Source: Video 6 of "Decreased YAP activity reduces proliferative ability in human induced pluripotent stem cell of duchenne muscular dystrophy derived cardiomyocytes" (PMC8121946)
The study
The authors use cardiomyocytes made from human induced pluripotent stem cells (iPSCs) to examine the actin cytoskeleton, the transcriptional cofactor YAP and proliferation in Duchenne muscular dystrophy (DMD). They compare cells from a healthy donor, from a DMD patient (dystrophin exons 48–54 deleted), and from the same patient line after CRISPR/Cas9 removal of exon 55, which restores the reading frame and gives a shortened dystrophin.

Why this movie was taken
It is one of three live-imaging movies (4, 5, 6), one per cell type. By the order in the text this one is the gene-edited patient line; the frames carry no genotype label. Red is LifeAct-TagRFP, which labels filamentous actin. Cardiomyocytes were identified by an EGFP troponin T reporter, not seen here. Single panel, confocal, about 24 h after seeding on a glass-bottom dish; stated interval 1 min, z-slices 1 µm thick. The printed clock runs from 0 to 30 min. Scale bar 10 µm.

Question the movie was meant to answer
How, if at all, do actin filaments move over time in this cell, and does this differ between the cell edge and the cell body?

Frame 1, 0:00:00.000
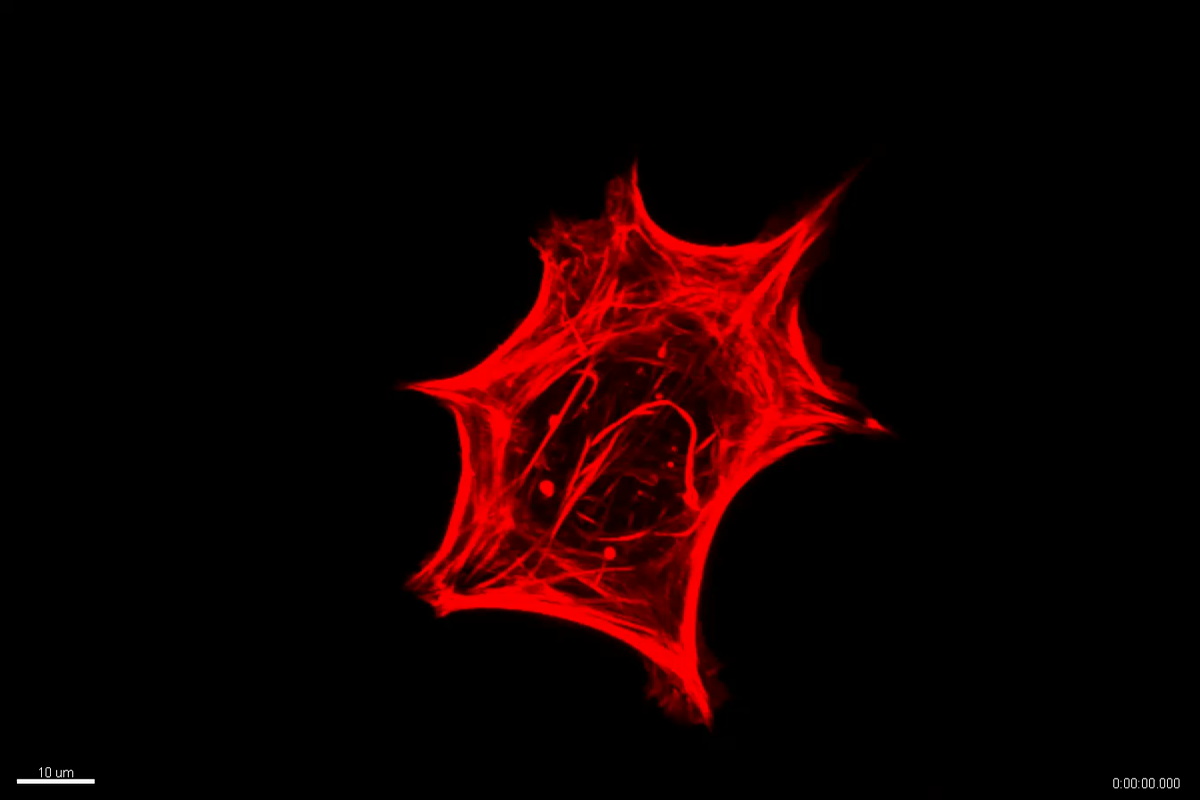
This cardiomyocyte, by its order in the text the exon-55-edited patient line, is anchored to the glass at a few corners and is probably pulling inward against them. Thick LifeAct-labelled bundles line concave edges between pointed tips, the shape expected when actomyosin tension in the arcs is balanced by adhesion at the corners, although neither myosin nor adhesions are labelled.

In muscle cells, dystrophin ties cortical actin to a membrane complex that binds laminin outside. Its loss in DMD weakens that link, and the shortened protein should partly restore it. In many cell types, tensed stress fibres favour nuclear YAP and proliferation, so the stability of this actin network matters here.

The actin is now organised in two zones. The periphery is densely bundled, with finer, frayed actin at some corners, possibly small protrusions. The interior is sparser, with long straight fibres, one strongly bent bundle, short fragments and round actin-rich spots of uncertain identity. The bent bundle may be slack or curving around an organelle such as the nucleus. Clear sarcomeric striation is not evident, so much of this actin looks like stress fibres rather than mature myofibrils.

One frame cannot show motion; the coming 30 minutes will test whether edge and body filaments flow, remodel or stay put.

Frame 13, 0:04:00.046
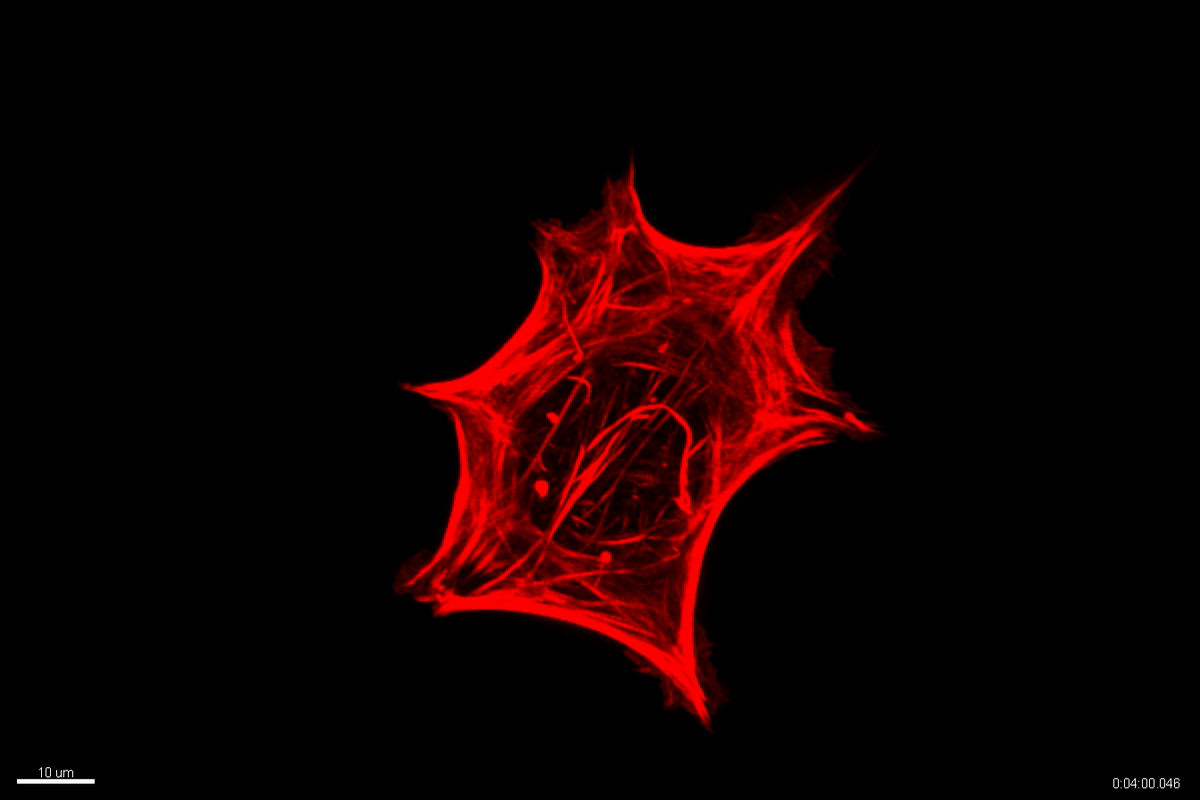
The cell keeps its tensed outer frame while ruffling around it and drawing actin inward from its upper and right sides. Over four minutes the thick arcs shift by less than about 0.5 µm, so contractile pull and attachment probably stay near balance.

Outside the arcs, veils with short spikes rise on both flanks of the long upper-right tip, along the concave edge beside the right-hand tip and at the lower-left corner. This supports the earlier suggestion of small protrusions, probably branched-actin ruffles. At the right-hand tip, an actin-rich spot moves inward by nearly 2 µm and the fibres behind it follow at nearly 0.4 µm/min, consistent with retrograde flow.

In the body, fine straight fibres become clearer in the upper interior and near the right-hand margin, while the hooked fibre fades along its shaft. Thin bundles may be assembling and disassembling, but a small focus shift could contribute. The bent bundle keeps its curve, yet it and the fibres around it move together toward the lower left by about 0.7 µm, roughly twice the shift of the lower arc. That difference suggests a slow inward flow that weakens toward the lower side, not stage drift alone.

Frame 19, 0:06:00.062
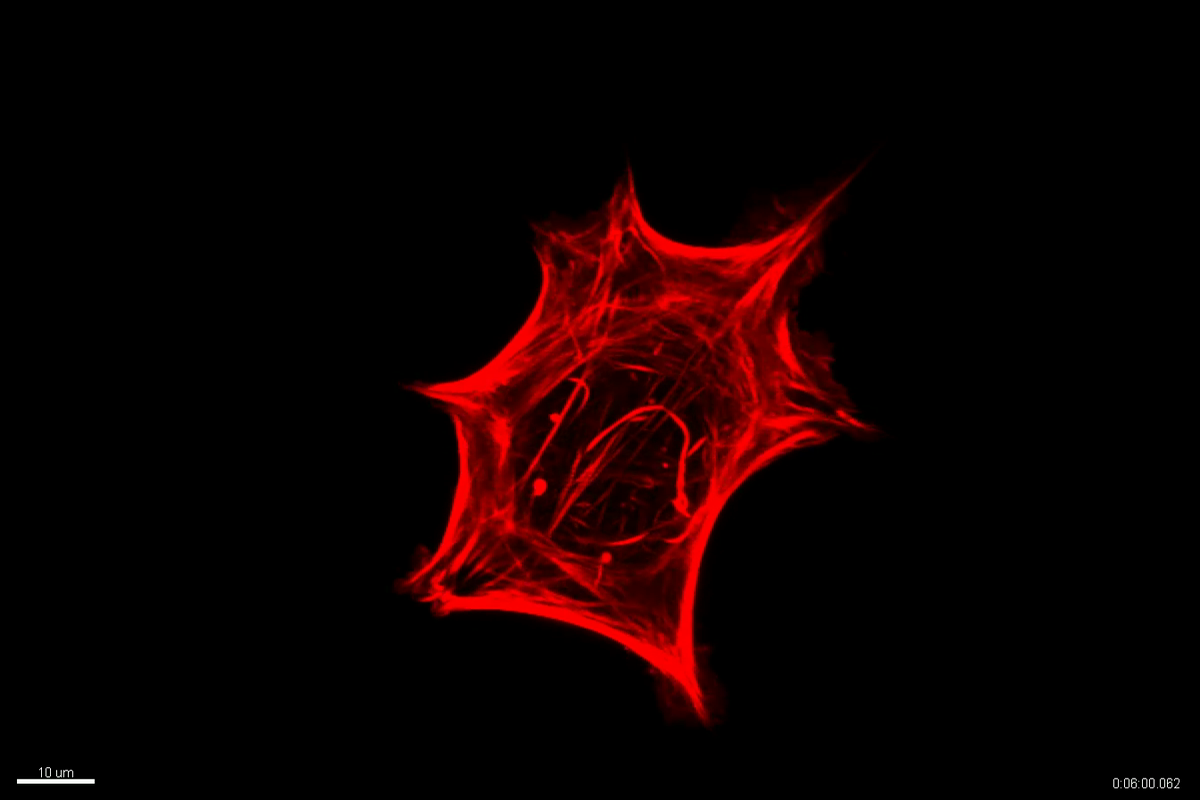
The cell again holds its tensed frame while thinner actin changes around it: the thick arcs and main corners stay in place, so pull and anchorage still look balanced. Outside the arcs, the ruffle beside the right-hand tip rounds up into a thicker lobe and the veil above the long upper-right tip broadens, while the lower-left veil shrinks. A diffuse fringe spreads around the bottom tip. Opposite changes at different corners within two minutes fit local ruffling, with branched actin probably assembling and disassembling, rather than sustained spreading.

In the body, a long thin fibre crossing the lower interior is lost and the bent bundle's extension toward the lower-left corner disappears, while a small actin node with radiating fibres becomes clearer nearby. Most of this happens in the first minute, so bundles may have disassembled or detached, but such simultaneous changes could also reflect a focus shift. The hooked fibre's shaft is clear again, so its earlier fading was probably not disassembly. The bent bundle and its neighbours advance by only about 0.3–0.4 µm, but in the same inward direction and at the same rate as before, so the slow flow from the upper and right sides continues.

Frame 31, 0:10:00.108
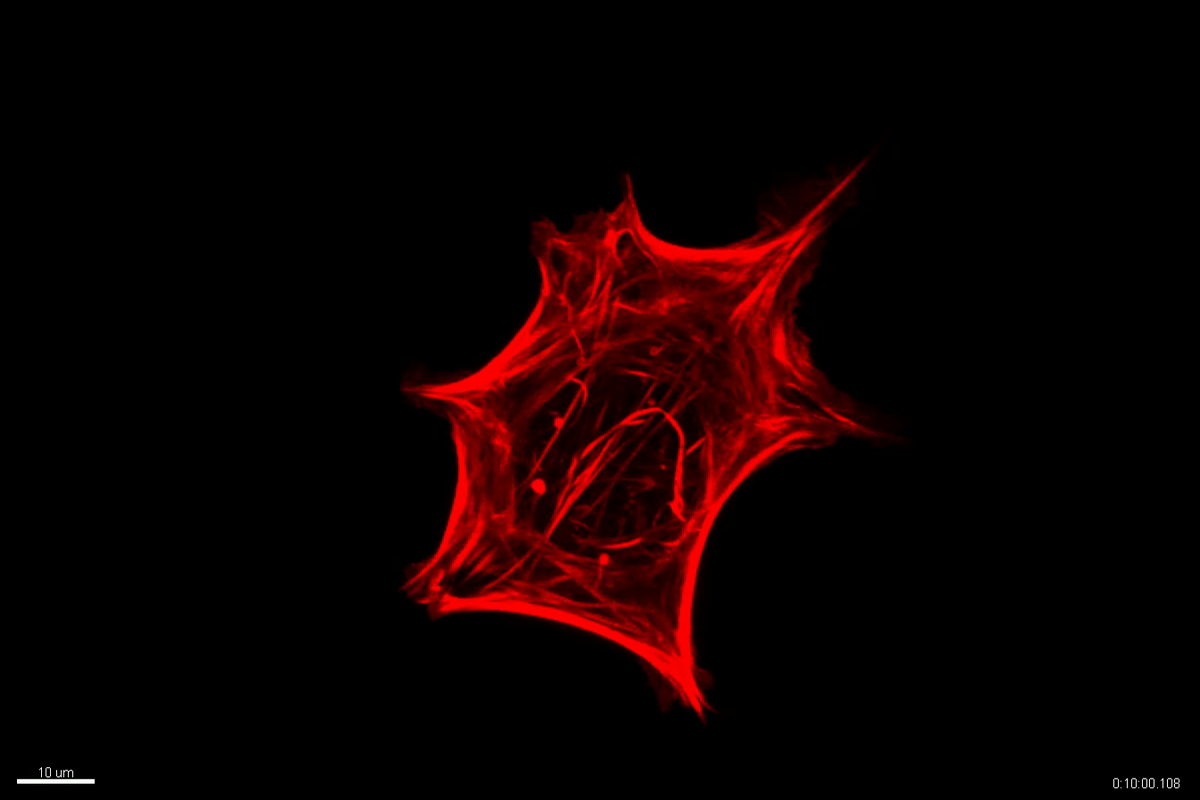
The cell keeps its contractile frame while the actin at its corners reorganises. The main arcs hardly move, but at the top corner the actin opens into a small loop beside a thinning tip that shortens by nearly 2 µm, and ruffle-like lobes spread along the neighbouring edge. A faint veil also widens beside the long upper-right tip, whose end advances by about 1 µm, while the veil above the right-hand tip draws back and that tip gains a faint, thin extension. Protrusion and withdrawal at different corners suggest local control of actin assembly and adhesion, not whole-cell spreading or contraction.

In the body, the bent bundle's extension toward the lower-left corner is back by 8 minutes, as the nearby actin node fades. Its return along much the same path weakens the earlier reading of disassembly; it may have left the focal plane, although regrowth is possible. The bent bundle keeps its shape but creeps another 0.5 µm or so toward the lower left, and the fibres behind the right-hand tip move inward faster, by nearly 1 µm. The core bundles therefore look carried as a connected network, fastest near the right-hand margin and slowest near the lower arc.

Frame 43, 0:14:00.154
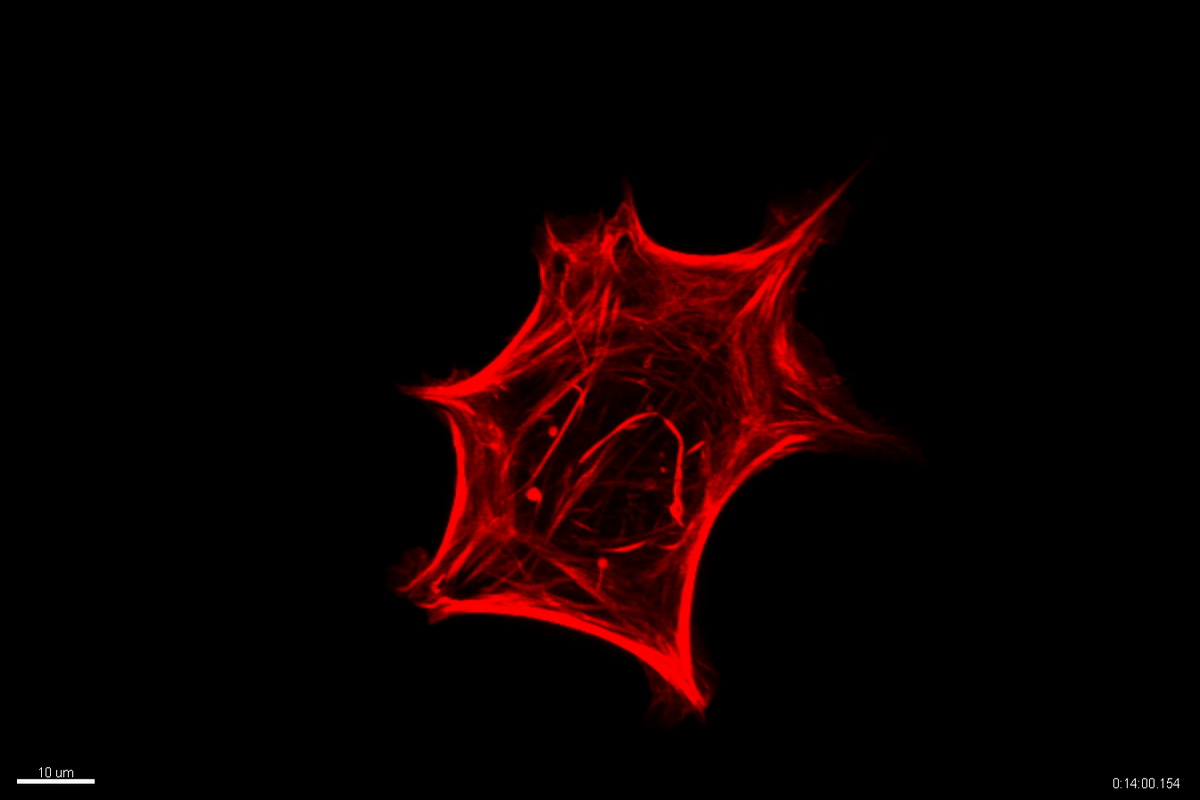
The cell keeps remodelling its corners around a slowly yielding frame. At the top corner, the ruffle-like lobes give way to narrow spikes with a faint veil between them, and the main tip shortens by nearly 1 µm. The faint end of the long upper-right tip stops advancing and, after 12 minutes, draws back by perhaps 1–2 µm. Meanwhile faint actin fringes spread at the lower-left and bottom corners, a veil regrows above the right-hand tip, and another spreads along that tip's lower side as its reach grows by about 2 µm. Actin assembly and adhesion are thus probably regulated corner by corner.

In the body, the hooked fibre's shaft strengthens and now lines up with a fibre running toward the top corner, perhaps through bundling or joining, though fibres at different depths could simply overlap. The bent bundle's lower-left extension fades again, mostly within a minute; this second disappearance again favours movement out of focus over disassembly. The two round spots beside the hooked fibre drift about 1 µm toward the lower left. They share this direction with the surrounding network: bundles under the upper arc move inward by about 1 µm and the bent bundle by about 0.6 µm, so this is the same graded inward flow, not a purely local displacement.

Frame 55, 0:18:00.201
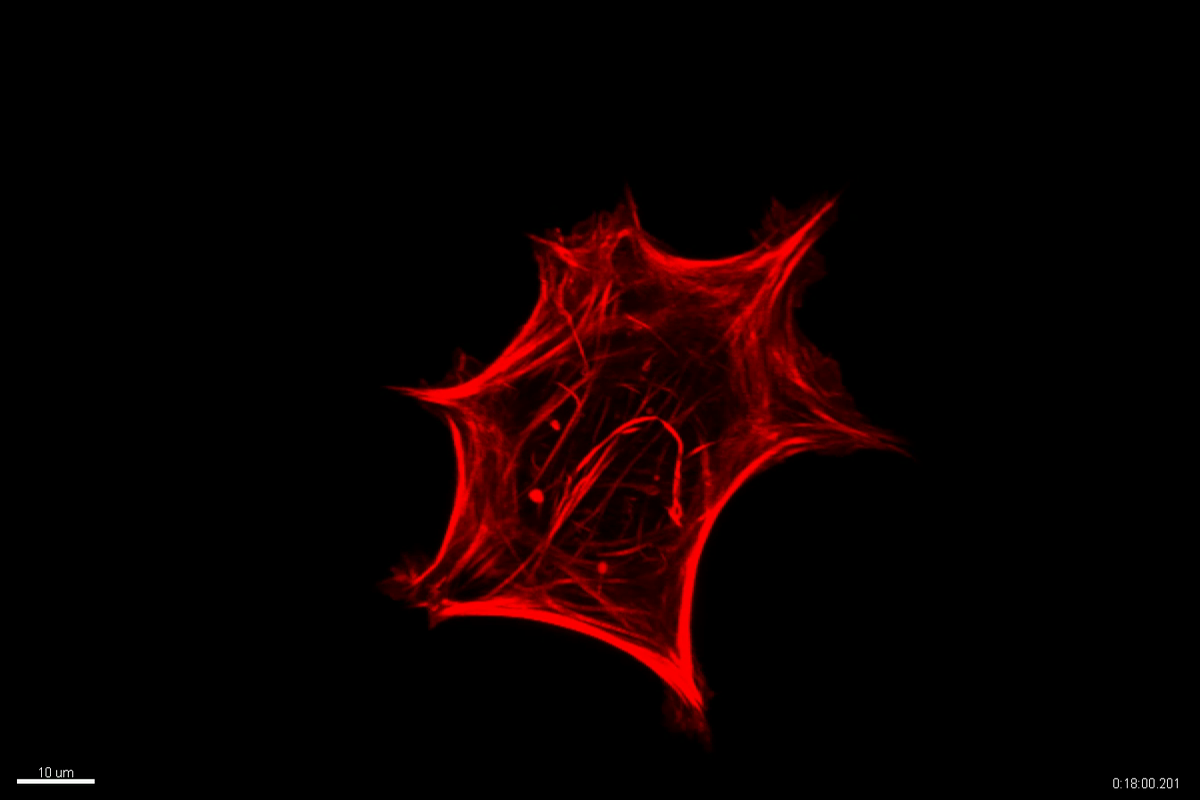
The cell is withdrawing one corner while others keep extending. The long upper-right tip shortens progressively by roughly 5 µm, mostly over the first three minutes, probably as its distal adhesions release or its actin core disassembles under tension. The arc joining it to the top corner moves inward by only about 0.7 µm, so much of the anchorage probably lies behind the retracting end, although it may be starting to give. Meanwhile the left tip lengthens by about 2 µm, actin fringes extend at the bottom and lower-left corners, and the veil above the right-hand tip gathers into a lobe, again suggesting local control.

In the body, the bent bundle's lower-left extension returns in the last minute, just as the hooked shaft and upper mesh dim and short fibres appear near the crest. Such simultaneous switching favours a focus shift over rapid assembly. The hooked fibre now looks separate from the fibre toward the top corner, so their earlier alignment was probably overlap, not joining. Bundles beneath the upper arc keep sliding inward at 0.15–0.2 µm/min and the bent bundle follows at about 0.1 µm/min, while the lower arc scarcely moves. The inward flow persists, weakening with distance from the upper margin.

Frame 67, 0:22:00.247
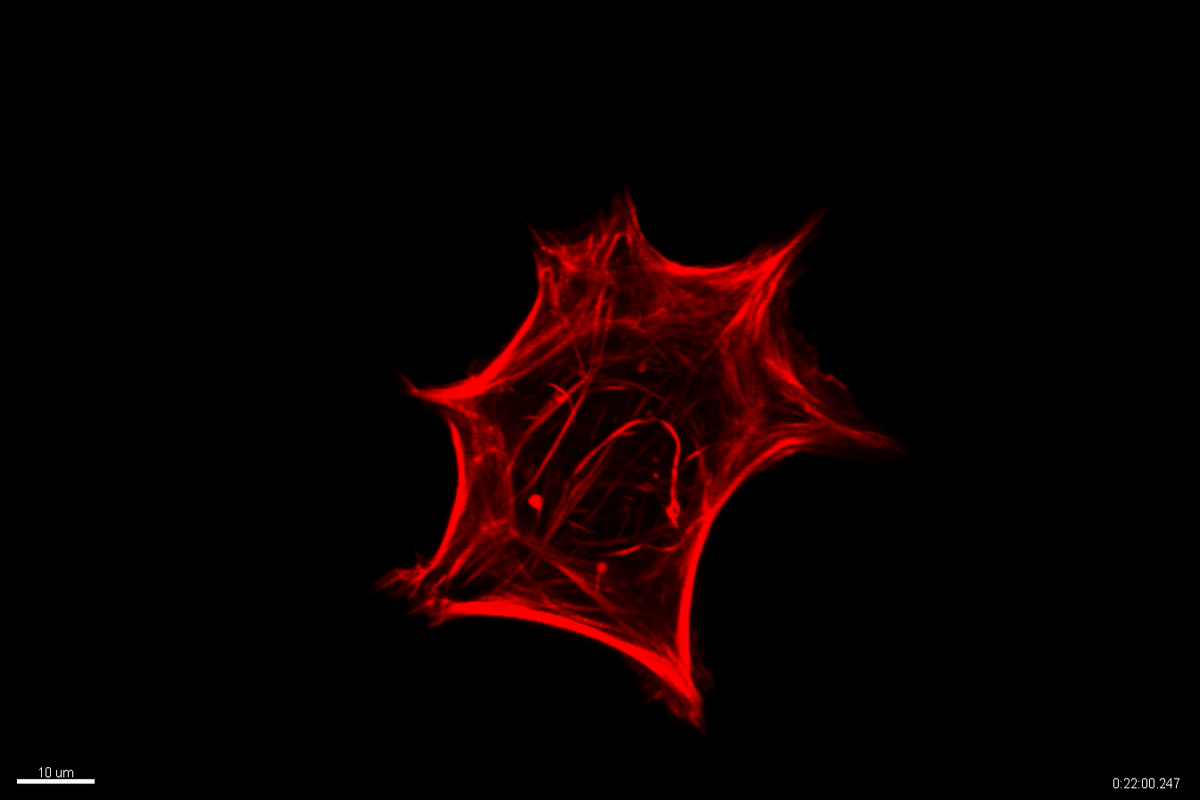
The cell withdraws several corners slightly as one of its thick arcs begins to give. The upper-right tip shortens by another 2–3 µm, mostly in the last minute, the veils on its flanks shrink, and the arc joining it to the top corner is drawn inward by nearly 1 µm, faster than before; the other arcs hold. Anchorage behind this tip is probably starting to yield to the pull. The left tip loses its recent extension, and the bottom fringe and the veil above the right-hand tip draw back. The lower-left fringe narrows into spikes without clear loss of reach.

In the body, the uppermost round spot beside the hooked fibre appears to jump about 3.5 µm toward the top corner within the first minute, then stays there. Such a move-and-stop fits an actin-coated vesicle being transported and captured, although a different spot may have come into focus. It runs against the slow inward flow, which continues around it at about 0.1 µm/min in the body and nearly 0.4 µm/min behind the upper-right corner.

By 21 minutes the bent bundle's lower-left extension fades as the hooked shaft, upper mesh and an arc above the crest strengthen. This reciprocal switching again favours focus drift over remodelling.

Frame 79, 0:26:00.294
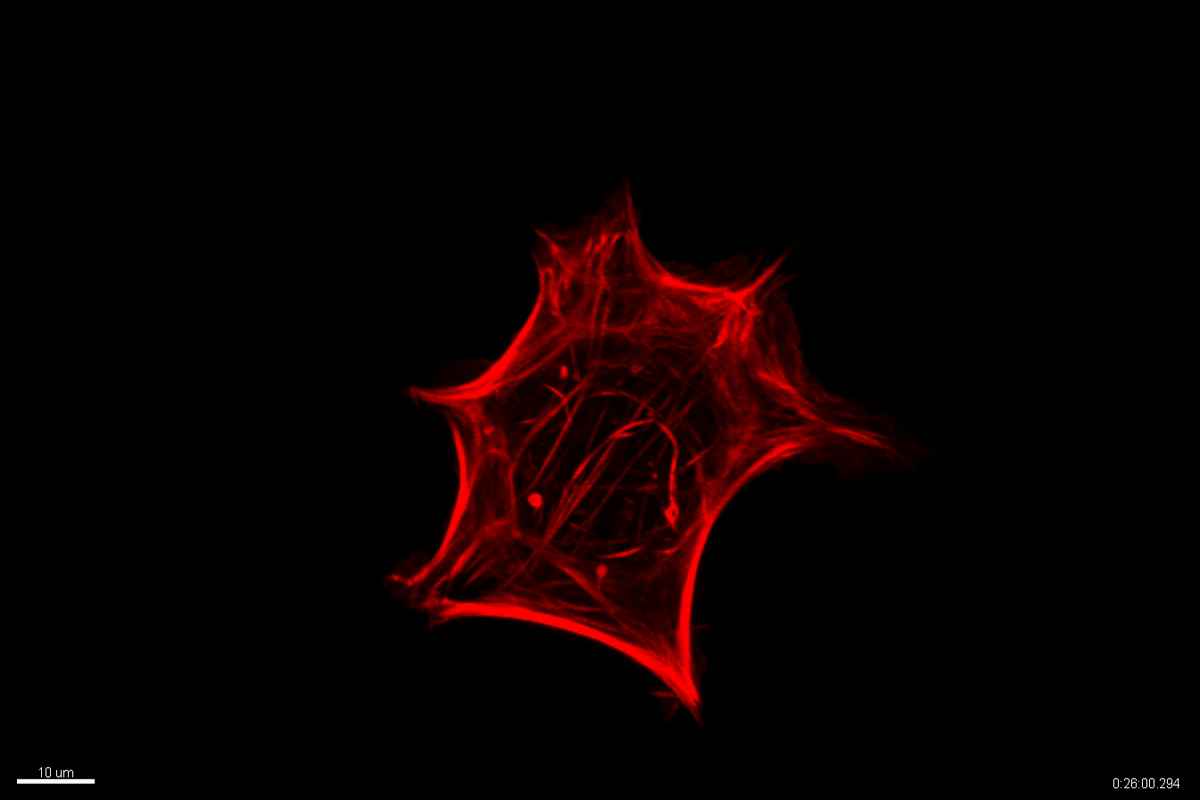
The cell is now losing ground at its upper-right corner, where its contractile frame clearly yields. The tip retracts by about 7 µm in four minutes. The arc between it and the top corner is drawn inward by roughly 2 µm, the bundles behind the tip move inward at about 0.6 µm/min, and they bunch into short, wavy strands. This fits adhesions sliding or releasing under actomyosin pull, with slackened bundles crumpling. Faint veils spread just outside the collapsing corner and around the right-hand tip, whose reach grows by 2–3 µm in the last minute, so protrusion probably continues as tension falls. The left and lower-left tips shorten by about 1–1.5 µm and the top tip lengthens by about 1 µm, while the other thick arcs hold.

In the body, the round spot beside the hooked fibre jumps about 3 µm toward the top corner in the last minute. Repeating its earlier direction after a pause would fit stop-and-go vesicle transport, though spots at different depths could swap. The bent bundle creeps on at only about 0.1 µm/min. The corner's retraction therefore speeds the flow of the actin just behind it, but not of the distant core, suggesting that the network deforms and buckles between them.

